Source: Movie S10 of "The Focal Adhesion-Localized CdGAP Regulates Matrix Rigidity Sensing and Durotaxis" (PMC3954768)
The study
The authors use siRNA to deplete cdGAP, a focal adhesion protein that inactivates the GTPases Rac1 and Cdc42, in human U2OS osteosarcoma cells, and compare cell shape, adhesions and migration on fibronectin-coated surfaces of different stiffness.

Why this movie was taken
It is the cdGAP siRNA condition of the durotaxis assay (durotaxis is movement from softer towards stiffer material); a separate movie shows control siRNA. Cells sit in a chamber where soft PDMS gel (about 1 kPa) overlaps the edge of a glass coverslip. Single panel, phase contrast, 10X objective, no fluorescent marker. Labels in the first frame mark rigid glass (above), soft PDMS (below) and the interface (long red line). Coloured dots and lines are drawn overlays, apparently tracks of individual cells, one colour per cell; one track is also red. Imaging began about four hours after plating and lasted about 16 h, one frame every 10 min, played at 10 frames per second. No scale bar or clock.

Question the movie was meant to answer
How do cdGAP siRNA-treated cells move in relation to the boundary between soft and rigid surfaces?

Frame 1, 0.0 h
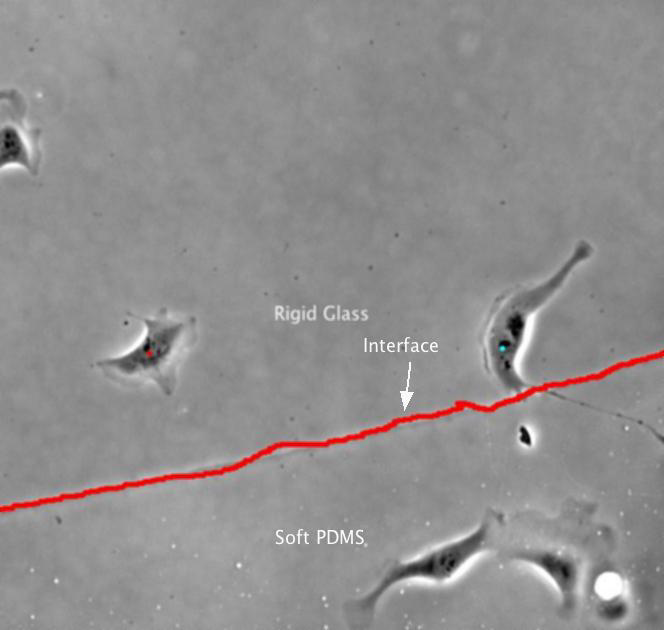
These U2OS cells crawl by coupling actin to fibronectin through integrin adhesions. Rac1 and Cdc42 drive actin assembly that pushes the front out, while myosin II pulls on the adhesions and retracts the rear. On glass the adhesions resist that pull, reinforce and signal; on 1 kPa PDMS the substrate yields. In many cell types this difference biases movement toward stiffer material. cdGAP sits at adhesions and switches Rac1 and Cdc42 off, so its depletion should leave them more active; the movie tests whether cells then still respect the stiffness boundary.

About four hours after plating, the cells have attached and spread on both surfaces. On glass, one tracked cell is pulled into several points with concave edges between them, as expected when contractile tension is held at discrete adhesions. The other tracked cell lies against the interface, curved, with a thin lamella along its convex side and a long process reaching deeper into the glass. A fine strand near its lower end runs over the PDMS, perhaps a retraction fibre or a neighbour's process. On PDMS, one cell is spindle-shaped and its neighbour spreads a broad lamella toward the interface, so soft gel still permits protrusion. Both marked cells start on the rigid side; direction cannot yet be judged.

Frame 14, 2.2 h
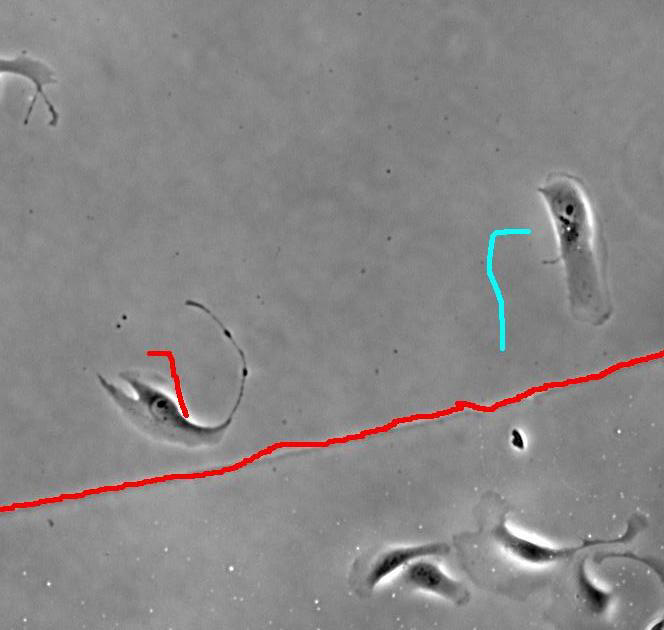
The two tracked cells polarise in opposite directions on the same glass, so stiffness alone is not setting their heading. The multipointed cell becomes a crescent, its convex lamella facing the gel and its body approaching the interface. Both poles of the crescent are drawn thin as it advances, but they then part ways. One thins into a long, beaded tail, which suggests its adhesions let go more slowly than the front advances. The other, a thin process at 1.5 h, is overrun by spreading lamella by 2.2 h, and the front begins to lean toward that pole.

The other cell migrates away from the interface, then turns its lamella sideways along the boundary. The strand over the PDMS stays joined to it, stretches, and is drawn in by 1.8 h, so it was this cell's own tail rather than a neighbour's process. This cell had therefore probably just come off the gel.

On PDMS, the spindle cell rounds up by 1.0 h, has split in two by 1.2 h, and its daughters are spread again by 2.2 h, so the soft gel supports mitosis and re-adhesion. The neighbour's lamella still faces the interface without carrying the body across. High Rac1/Cdc42 activity could sustain these broad fronts, but that needs the control.

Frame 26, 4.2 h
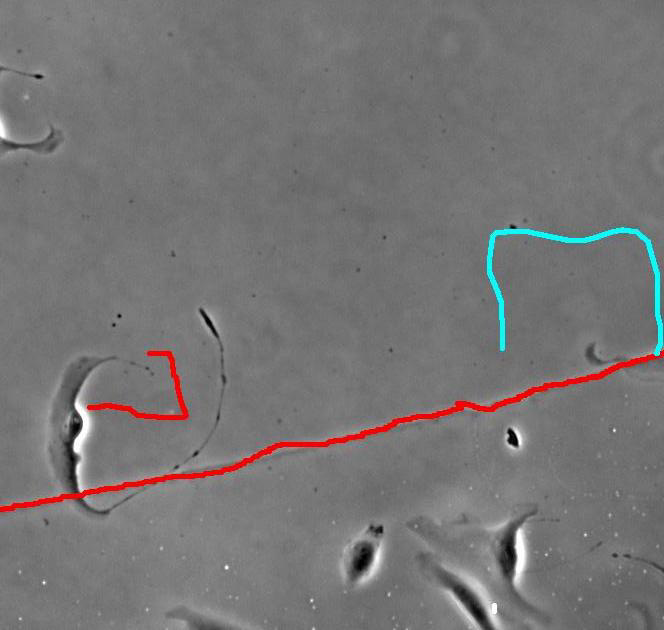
Both tracked cells re-steer without being turned back by the boundary. The crescent cell stops heading straight for the gel: by 2.8 h its convex lamella points along the interface, and the body follows on glass. As the crescent lengthens, its lower pole slides over the interface and lies on PDMS from about 3.5 h. Active spreading or simple widening of the front could do this, but contact with soft gel does not make the pole withdraw. The old tail stays anchored on glass and is now stretched across the gel edge, so rear release still lags.

The other cell runs along the boundary to the field edge, then turns toward the gel from about 3.3 h; its track reaches the interface at 4.2 h. Most of the body is out of view, so crossing is unproven.

On PDMS, the two daughters separate, joined at 3.5 h by a thin, beaded thread, probably the cytokinetic bridge, which is gone by 3.8 h. The bridge would then have outlasted the division by more than two hours. The neighbour reshapes its lamella but still does not reach the glass.

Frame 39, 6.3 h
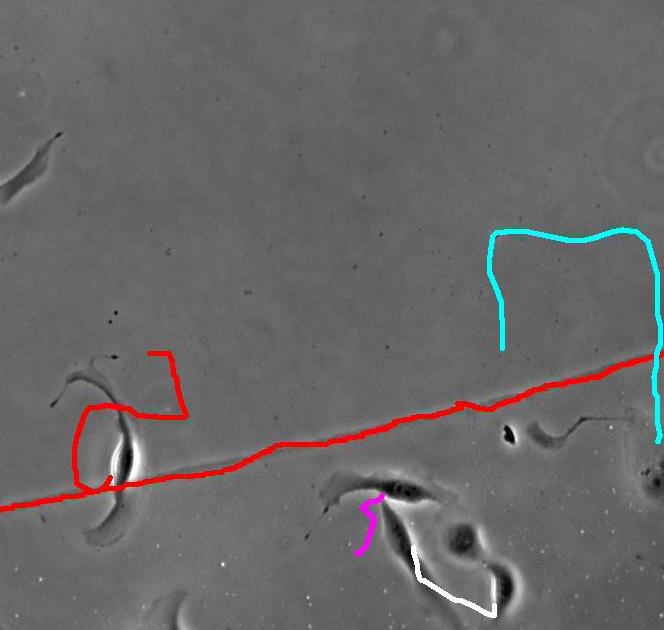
Stiffness is not confining these cells to the rigid side: the cell that had run to the field edge now carries its body onto the gel. Its track passes the interface by about 4.3 h, though the body only comes back into view, on PDMS, near 6.3 h. Its process ends in a fan-shaped lamella that slides from the glass edge onto PDMS between 4.8 and 5.7 h.

The crescent cell's body glides to the boundary by 5.3 h, then its lamella switches to the opposite flank. By 6.3 h it straddles the edge, with one spread end on each substrate and the body edging back onto glass. Its long tail releases around 6.0 h and is gone by 6.3 h, so rear adhesions do let go, after hours of delay. Protrusion on both surfaces would fit weakly restrained Rac1/Cdc42, though that is a guess.

On PDMS, the two newly tracked cells are sisters, the daughters of the earlier division, so their paths are not fully independent. Both shift toward the glass without reaching it; one turns its lamella to the interface. The broad-lamella neighbour is rounded by 5.0 h and cleaving by 5.5 h, and its daughters re-spread.

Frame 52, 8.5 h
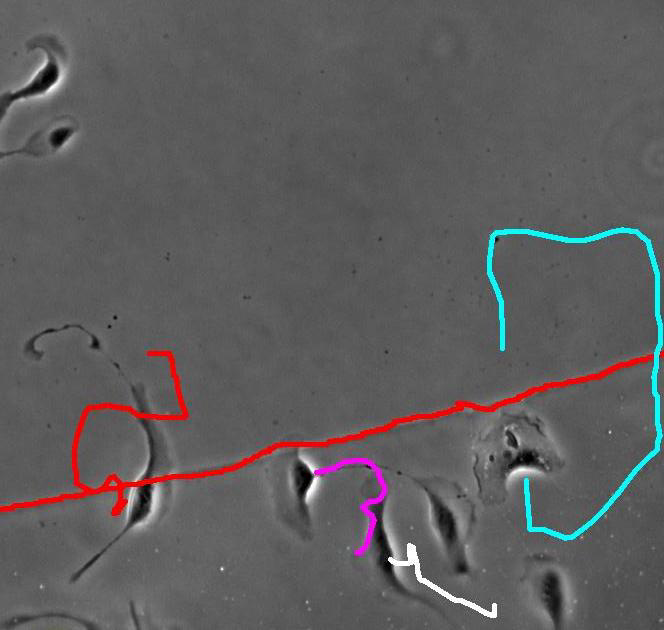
The cell that had crossed onto the gel stays there and crawls on PDMS. Its body moves along and away from the interface until about 7.3 h. A new lamella then fans out toward the boundary, leaving the body behind a narrow, taut neck; between 8.2 and 8.3 h the rear comes free and the body is pulled into the fan within a single ten-minute interval. That suggests adhesions on 1 kPa gel bear enough tension to tow the cell, though it has not returned to glass. Bright granules, probably vesicles or lipid droplets, appear beside its nucleus as the body spreads again.

The straddling cell stops edging back onto glass, and its body slips onto PDMS by 7.0 h. Its process on glass thins and beads but is not lost. From about 8.0 h the glass-side arm broadens while the gel-side lamella collapses into a thin tail, so polarity has reversed toward glass.

The upper tracked PDMS cell reaches the interface by 7.8 h but travels along it, trailing a beaded tail; its lower sister stalls. Boundary contact still does not dictate a heading.

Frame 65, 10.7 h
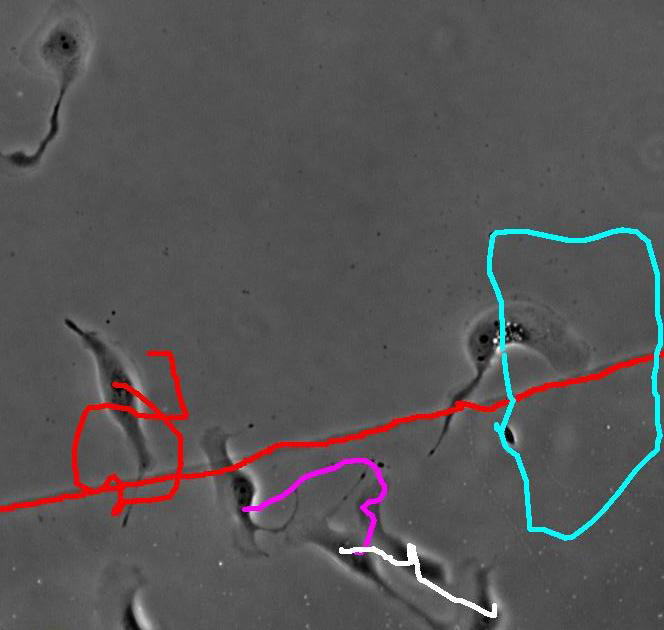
Both cells that had gone from glass onto gel now return to glass, so the boundary is crossed in both directions. The straddling cell's polarity reversal holds: its beaded glass process shortens and thickens into a broad front by 10.0 h, while the body is drawn onto glass between 9.2 and 9.7 h. That suggests the surviving glass adhesions outpulled the thinning gel-side tail, which still spans the interface. By 10.7 h the front has narrowed again.

The other returner reaches the boundary by 9.2 h, swings its lamella along it, then spreads over glass from 10.0 h and pulls its body across by 10.3 h. A process linking it to a gel neighbour stretches thin and parts by 10.3 h, so contact repulsion may have helped steer it.

The upper tracked gel cell extends a process onto glass, its body still on PDMS; the lower one moves sideways. These returns would fit durotaxis, but two re-crossings could also be chance.

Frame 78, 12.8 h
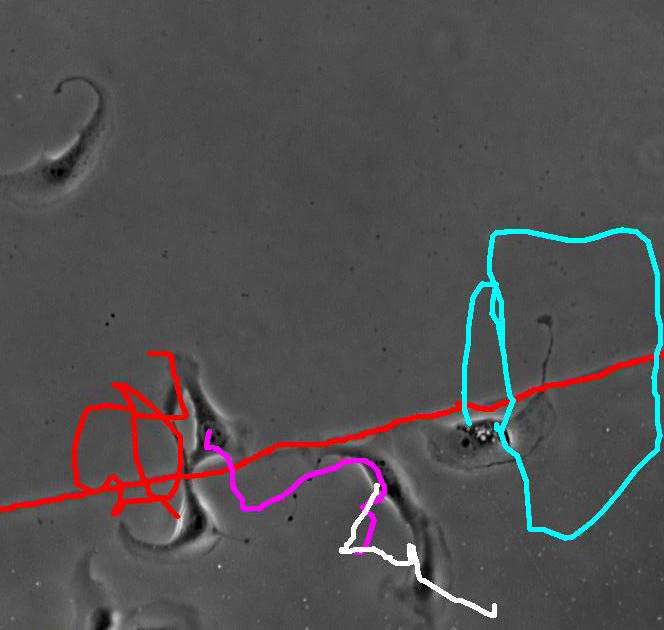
Both cells that had returned to glass go back onto the gel, so those returns now look less like durotaxis. The granule-rich cell still advances over glass until 11.3 h with its thin tail anchored on gel. By 11.7 h its lamella has swung round to the side where that tail joins, and only then is the tail pulled off the gel, by 12.0 h. By 12.2 h the lamella faces the gel, and by 12.8 h the body is on PDMS with a thin, club-ended tail left on glass. The former straddling cell also swaps ends: its old gel-side tail thickens as the cell shortens, then by 11.7 h fans out over the gel edge with the rear drawn thin on glass, and its body is on PDMS by 12.5 h. Persistent Rac1/Cdc42 activity could let fronts re-form on either substrate, but that is a guess.

The upper gel cell does the opposite, pulling its body onto glass by 11.7 h as a thread to its sister, the lower tracked cell, stretches and then parts by about 12.0 h. It touches the former straddler from about 12.2 h, so contact may affect both headings. The lower gel cell nears the boundary, still on PDMS.

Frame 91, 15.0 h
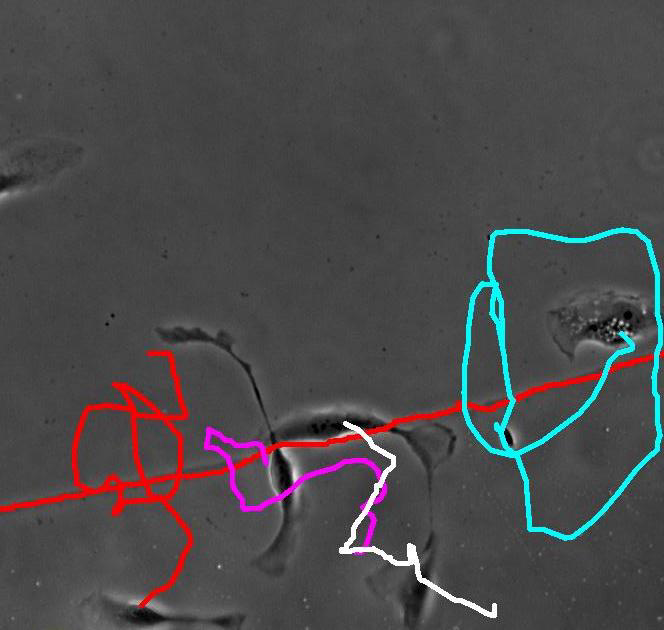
Crossings now split evenly, two cells onto glass and two moving onto or deeper into gel, so stiffness still shows no consistent pull. The granule-rich cell reverses again: the tail it left on glass gains a thin lamella at its base by 13.5 h, a broad front lies there by 14.0 h, and the body is on glass by 14.7 h. An adhesion retained on glass probably gave the new front a foothold.

The lower gel cell sends a lamella over the edge and brings its body onto glass by about 14.3 h, though a new fan opens on the gel side by 15.0 h. The upper cell does the opposite, spreading over PDMS from about 13.7 h, with its body there by 15.0 h and a thinned neck to its ruffled glass arm. It had turned before meeting the lower cell, so that contact did not start its return.

The former straddler migrates deeper into gel without being held at the edge. Its glass tail shortens, beads up at the boundary from 14.3 h and leaves the glass only by 14.7 h, so release again lags well behind the body. No new front grew from this retained tail.

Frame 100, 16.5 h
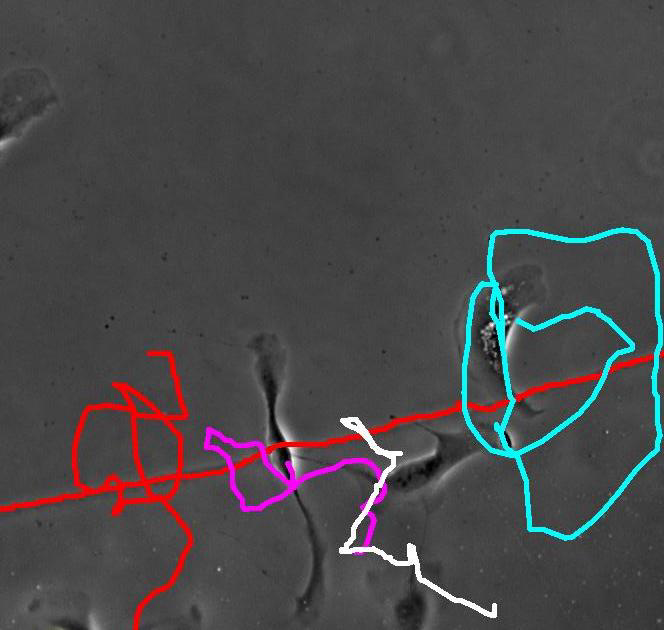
The last interval ends with no net gathering on glass. The lower gel cell's fan becomes its new front and draws the body off glass onto PDMS by 15.7 h, then farther along the gel. Its strand to a gel neighbour thins and fades after 16.0 h, while its rear stretches toward the upper cell. It reversed while touching that cell, so contact repulsion could have contributed.

The upper cell first moves deeper onto PDMS until about 15.7 h, its neck to the ruffled glass arm drawn to a thread. The arm does not let go: its tip shortens, leaving faint retraction fibres on glass, while its base thickens from 15.8 h and fans out by 16.5 h as the gel-side process thins. The body, still on PDMS, is drawn part of the way back to the edge, so its polarity is swinging toward glass again.

The granule-rich cell re-forms its front along the boundary and travels on glass; its trailing pole briefly reaches the gel, then largely withdraws. The former straddler leaves view deeper on PDMS.

Cells thus keep protruding, pulling and repolarising on both substrates, consistent with weakened durotaxis after cdGAP loss, though four tracks, two of them sisters, need the control.

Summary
U2OS cells move by pushing out actin-rich lamellae, gripping fibronectin through integrin adhesions, and pulling the body and rear forward with myosin. Here cells spread, polarised and crawled on both glass and 1 kPa gel. Two gel cells divided (about 1.2 and 5.5 h) and their daughters re-spread; the first pair of daughters became the two gel-starting tracked cells. The two tracked cells that began on glass moved onto gel (one at about 4.3 h by its track, seen there by 6.3 h, the other by 7.0 h), returned by about 10 h, and were on gel again by 12.8 h. One then regained glass by 14.7 h; the other went deeper into gel and left view. The two sisters reached glass at 11.7 and about 14.3 h, then moved back by 15.0 and 15.7 h. Cells often reversed by letting a lamella collapse and opening a new front at the opposite end, frequently beside or from a process still anchored there. Weakly restrained Rac1/Cdc42 could favour this, since cdGAP loss raises their basal activity in podocytes (PMC9636259), but it was not measured here.

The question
The cdGAP siRNA cells cross the boundary freely in both directions and do not gather on glass. The four tracked cell bodies cross five times onto glass and six times onto gel. Two start on glass; at the end one is on glass, two have their bodies on gel, one of these straddling the edge, and one has left view over gel. The tracks at 8.5, 12.8 and 16.5 h show this best. In the control movie all four tracked cells start on gel: one crosses at about 3 h and stays well inside the glass, one crosses at about 10 h and is then no longer tracked, one hovers at the edge and divides there, and one reaches the edge at about 13 h and stays along it. The contrast supports weaker durotaxis after cdGAP loss. It remains partial: few cells, two of them sisters here, different starting sides and frequent contacts.

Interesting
1. Anchored tails can become fronts. The granule-rich cell's glass tail gained a lamella at 13.5–14.0 h, the former straddler's gel tail thickened and fanned out by 11.7 h, and another cell's thinned glass arm fanned out again by 16.5 h. Retained adhesions may act as a spatial memory that favours re-crossing, though tails released at 6.0 and 14.7 h gave no front. Moderately sure; test by laser-cutting tails and imaging paxillin with a Rac1 biosensor.

2. Rear release is slow. One beaded tail stayed anchored on glass from about 2 h until 6.0 h. An untracked control cell on glass also trails a long tail for several hours, so this is probably a U2OS habit rather than an effect of depletion. Sure of the delay, unsure of the cause; compare many control and depleted cells using traction force and RhoA imaging.

3. Contact may steer cells. Some turns coincided with touching neighbours or parting links (10.3, about 12 and 15.7 h), but one cell turned before contact. Low confidence; compare isolated cells with staged collisions on uniform glass or gel.

